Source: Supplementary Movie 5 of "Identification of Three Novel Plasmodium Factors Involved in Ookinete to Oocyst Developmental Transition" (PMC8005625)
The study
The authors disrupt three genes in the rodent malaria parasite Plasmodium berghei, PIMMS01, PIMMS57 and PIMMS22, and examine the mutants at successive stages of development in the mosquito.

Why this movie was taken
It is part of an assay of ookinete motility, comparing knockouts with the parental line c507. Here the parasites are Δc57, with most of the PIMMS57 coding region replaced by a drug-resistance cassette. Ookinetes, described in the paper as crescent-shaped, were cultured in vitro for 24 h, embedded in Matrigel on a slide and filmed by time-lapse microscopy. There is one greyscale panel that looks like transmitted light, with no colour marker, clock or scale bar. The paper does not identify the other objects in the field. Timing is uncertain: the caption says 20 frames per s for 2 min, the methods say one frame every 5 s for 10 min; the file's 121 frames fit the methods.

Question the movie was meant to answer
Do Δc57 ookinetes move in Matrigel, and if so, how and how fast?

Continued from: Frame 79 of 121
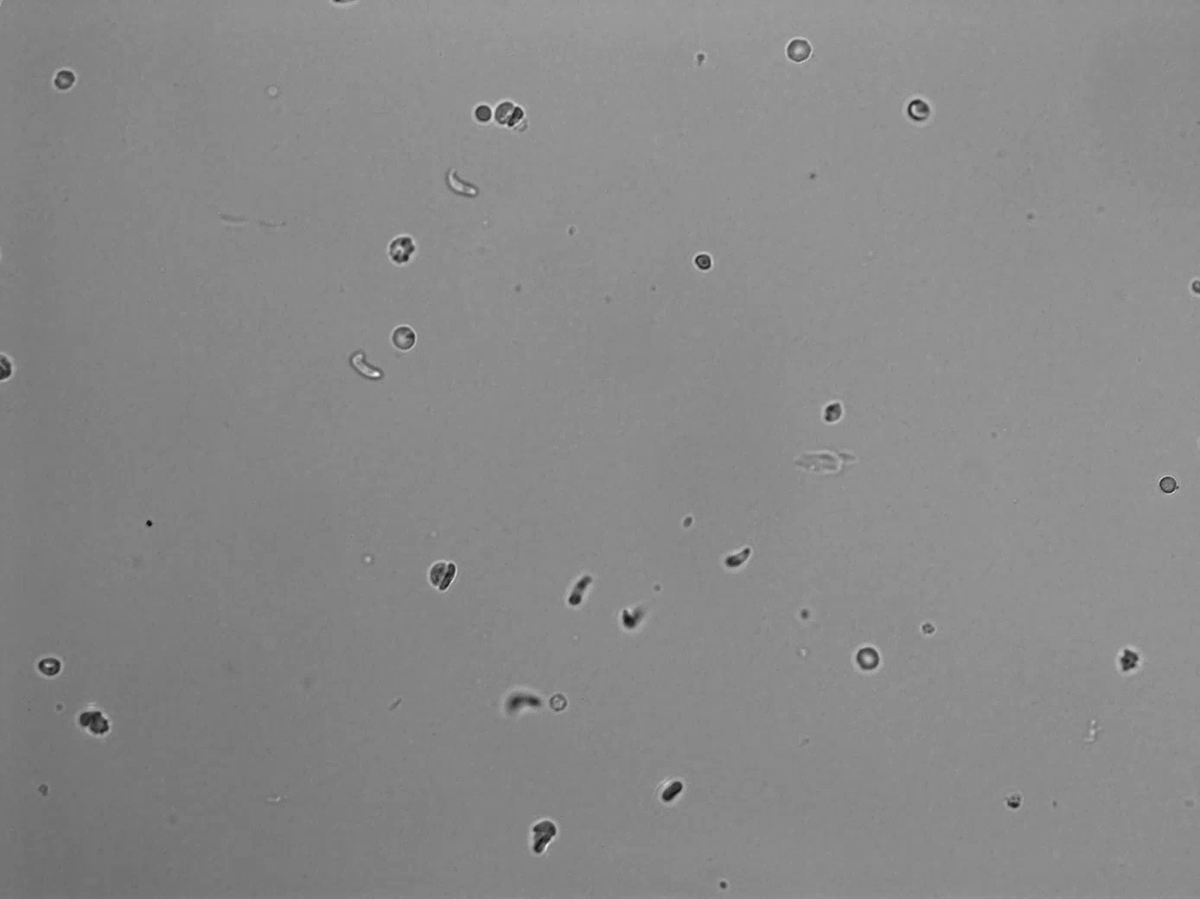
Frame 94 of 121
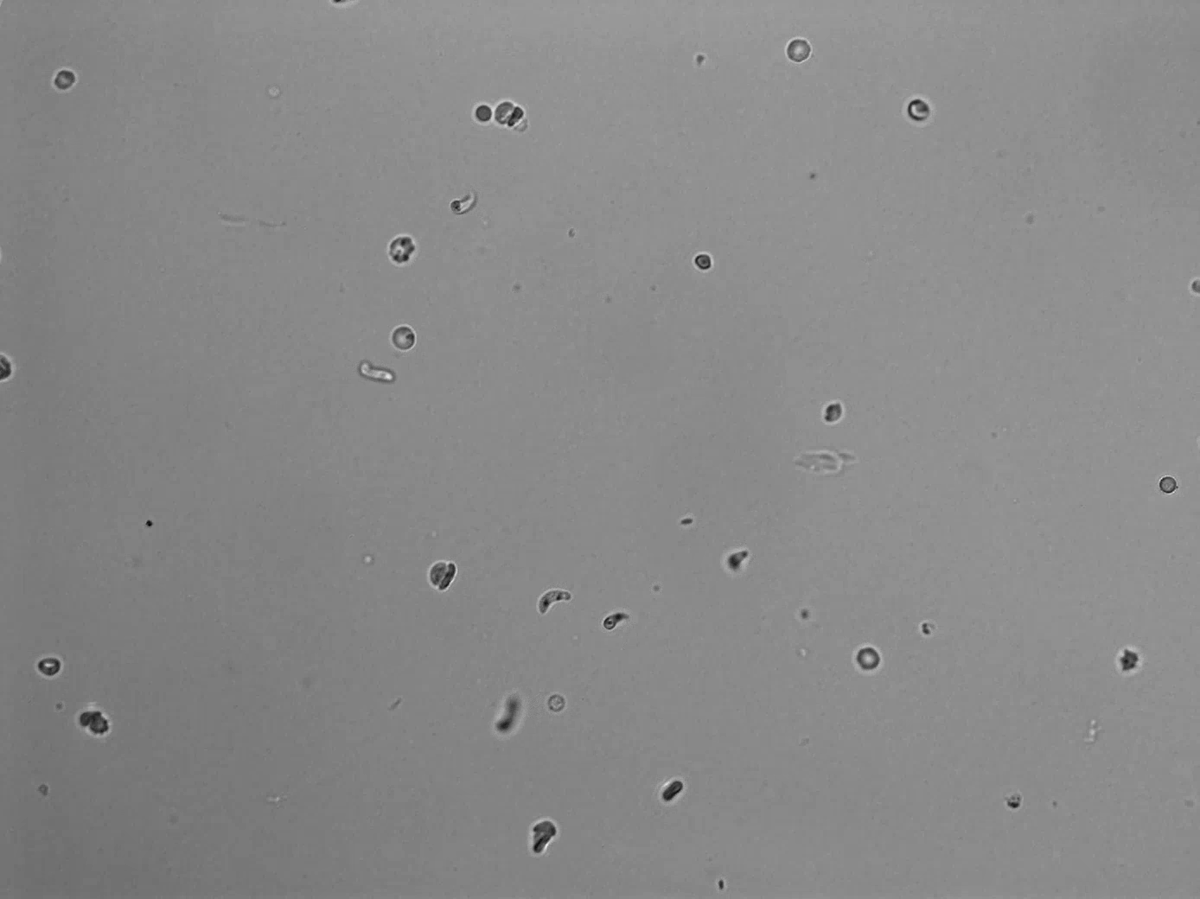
Δc57 ookinetes still couple rolling to gliding, and the formerly hooked parasite gives a clean half-turn: within about 30 s by the methods' timing, it goes from a U, through an almost straight view, to an arch bent the opposite way. A stiff curved body turning at roughly one revolution per minute would explain this. It then narrows to a shorter, sharper form, probably tilting again.

The translucent parasite does much the same a little later. It shortens, reopens as a crisp crescent with visible internal granules, straightens, then bends the opposite way within about 40 s. It has shifted by more than half a body length and is back near focus, so the cell was travelling through depth with its motor intact. The rod-like parasite straightens and swings away from the fixed round cell, still blurred, and begins to bend back the other way.

The upper parasite leaves its planar arc, reverses its bend and then tips so that its leading end becomes a dark disc. The one beside the red cell straightens and advances about a third of its length. Planar gliding was therefore, at least for the upper cell, probably a temporary phase, not a separate kind of motility.

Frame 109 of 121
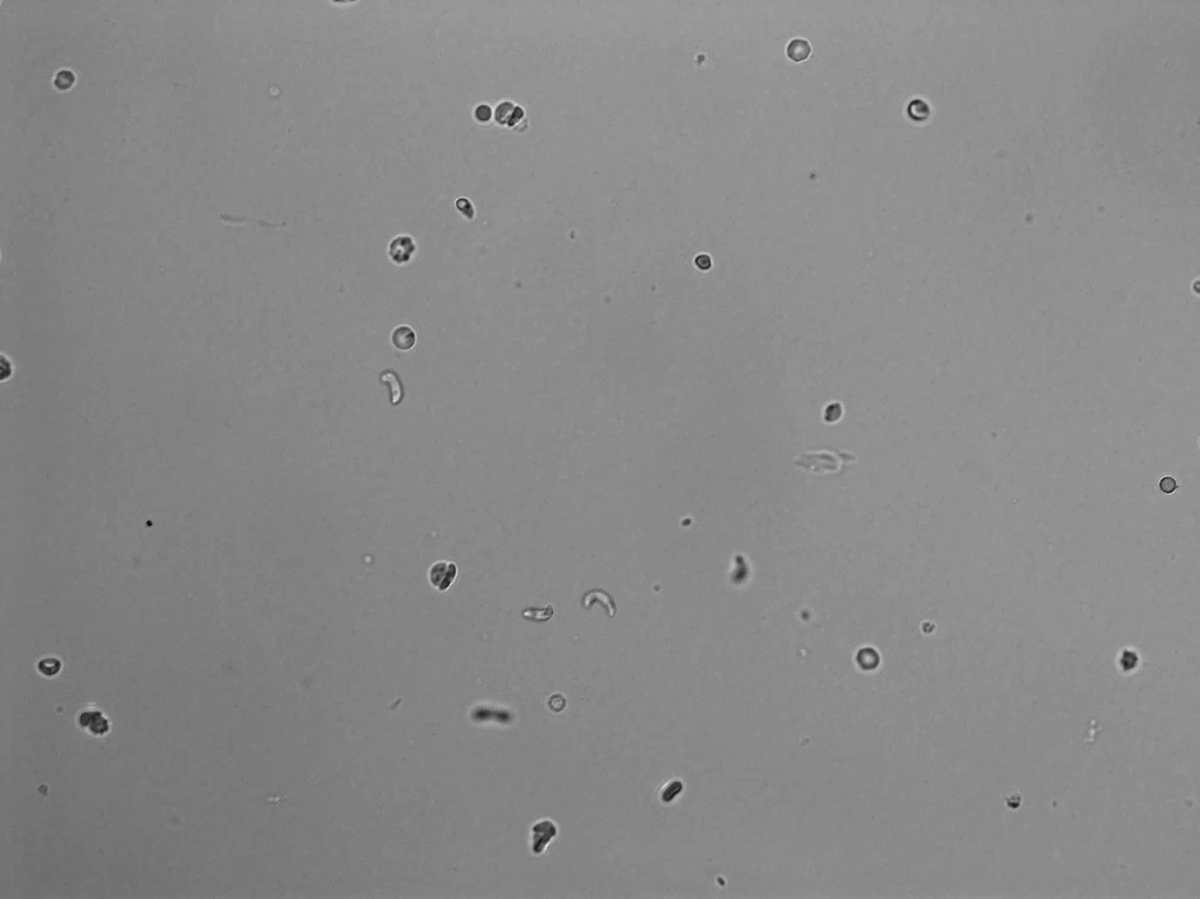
Δc57 ookinetes alternate between turning through depth and gliding along their own curve, and the formerly hooked parasite shows both in sequence. Over the first 35 s or so (methods' timing), it unfolds from a short tilted form to a pale crescent with one dark tip. Its upper end then leads along the arc while the tail follows, with little further rolling. The dark tip vanishes as the whole body comes into plane, so it was probably a steeply tilted end.

Its translucent neighbour narrows, probably rolling, as it shifts by about half a body length. The parasite beside the red cell bends again, but now to the opposite side from its long planar arc, so it too has probably rolled by about half a turn. It advances about half its length, roughly 4 µm/min if it is 10 µm long. The rod-like cell swings nearly a quarter turn and straightens, still blurred, while the upper parasite stays nearly end-on.

The red cells stay fixed. PIMMS57 is therefore dispensable for sustained gliding here, but a normal speed needs comparison with c507.

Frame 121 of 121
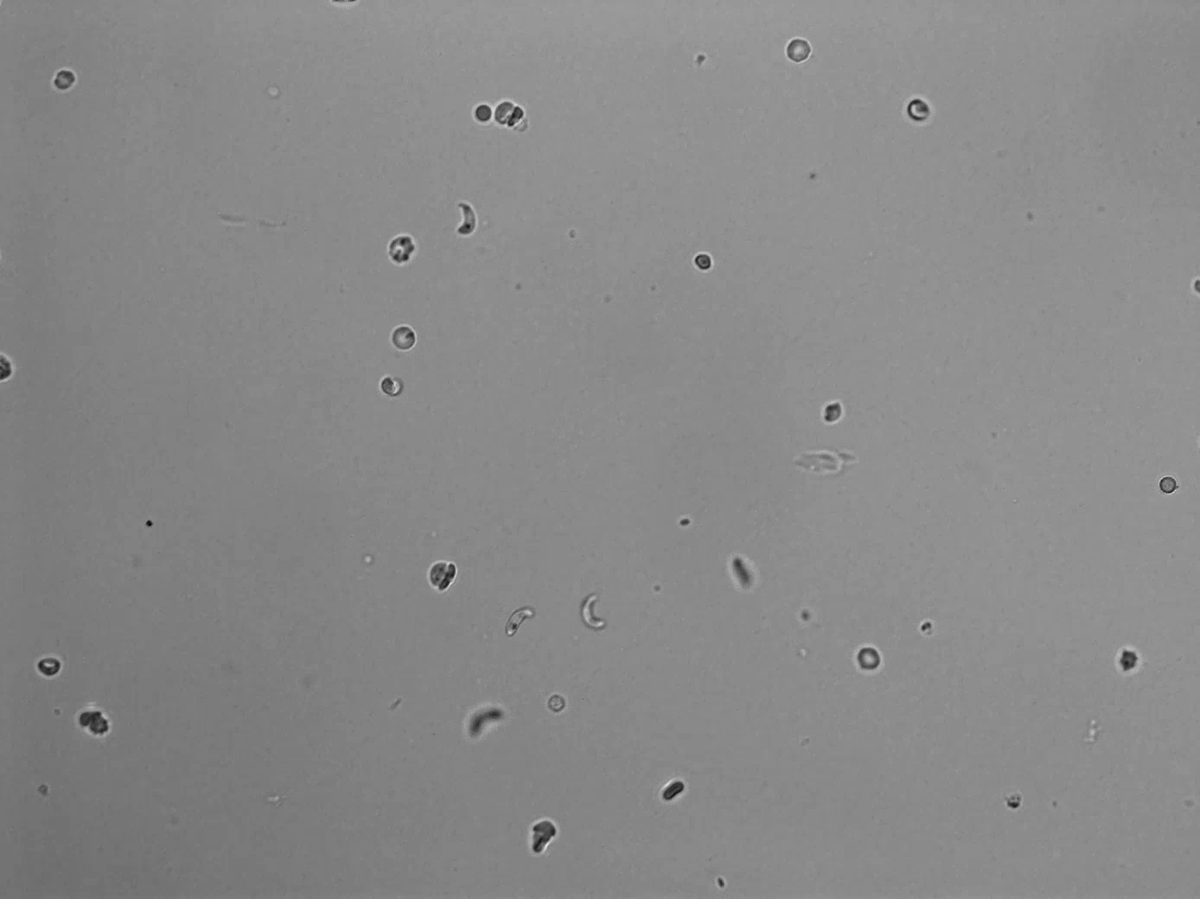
Δc57 ookinetes are still gliding at the end of the recording, about 10 min by the methods' timing, so the motor shows no general run-down without PIMMS57. Over this last minute the formerly hooked parasite slides round its own arc by roughly a third of a circle, keeping its bend with little sign of rolling. Its translucent neighbour advances about half a body length, near 5 µm/min if it is 10 µm long, and rolls from a narrow rod into a crescent. A dark spot near its front, sharp in this flat view, is probably pigment.

The parasite beside the red cell keeps its bend on the same side, then curls up within about 30 s: its leading end hooks round, darkens as it leaves the plane, and comes to overlap the rest of the body until only a disc is left. It is probably steering into depth and nearly end-on, and could pass for a red cell in this frame alone. The upper parasite unfolds as it comes out of its tilt, while the blurred rod bends again.

These cells therefore switch between planar arcs and turns through depth. Whether their speed or path is normal can be judged only against c507.

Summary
Ookinetes glide by linking surface adhesins, through a submembrane actin–myosin A motor, to the surrounding matrix; this mechanism is known from other work and is not visible here. All six Δc57 ookinetes followed closely moved in the Matrigel while the red-cell-like landmarks stayed in place. One of them, standing nearly end-on, held its place for about 2.5 min before it began to move. Times assume 5 s per frame.

In the first 30 s (frames 1–7), cells advanced by small steps, and one threaded itself around a tight bend. From about 0.5 to 2 min, cells tipped end-on and some left focus. Crescents repeatedly became straight and then bent the opposite way, as stiff curved bodies rolling about their long axes would; the rod-like cell did this from the first two minutes to the end, and others joined it from about 2 min. From about 4 to 10 min, cells alternated such rolling with sliding along their own arcs. At the end they were still moving, so there was no general run-down.

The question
Largely answered. Δc57 ookinetes clearly move: frames 1, 7, 18, 64 and 121 show parasites changing place and heading among fixed round cells. They move by gliding with rolling and depth changes, plus planar arcs (frames 49–64, 109–121). The rod-like cell made nearly four turns, each taking about 1.5–3 min, and the formerly hooked cell a full turn in about 1.5 min (frames 49–64). Wild-type helical loops take 1.6 ± 0.4 min in Matrigel (PMC4286792). This fits corkscrew motion, but the depth track and its handedness were not resolved.

Over 10 min, three parasites ended roughly three body lengths from their start, two about one and a half, and one only about half. With an assumed 10 µm length, the fastest net rate is about 3 µm/min, and projected path speeds averaged roughly 2–4 µm/min, with faster single steps. Missing depth makes these minimum estimates. In the parental c507 film (Supplementary Movie 1), two ookinetes followed throughout rolled and tipped in the same way and covered about 3.5 and 4.4 body lengths of projected path, against about 2–4 here. That argues against a gross defect, but two cells, in a gel where red cells drift, cannot exclude a mild one.

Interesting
First, three neighbouring parasites, the two initially translucent cells and the rod below them, finish with nearly the same net displacement, while the other three do not share it. This could reflect a local gel texture, a cue or chance. The displacement is fairly certain, because the two that blurred together always stayed about a body length apart; a shared cause is a guess. Tracking many cells in 3D with beads in the gel would test it.

Second, individual cells switch between rolling through depth and planar arcs. Contact with the slide or a gel interface might suppress rolling. The switch is moderately certain, the cause unknown. 3D imaging at measured distances from the glass, in Δc57 and c507, would test it.

Third, one parasite starts late. It may have been idle, or turning on the spot while end-on. Gliding in *P. berghei* ookinetes depends on calcium kept high by protein kinase G (PMC3942320), so a calcium rise could be the trigger, which is a guess. The delay is fairly certain, its nature is not. Filming Δc57 with a calcium reporter would help.

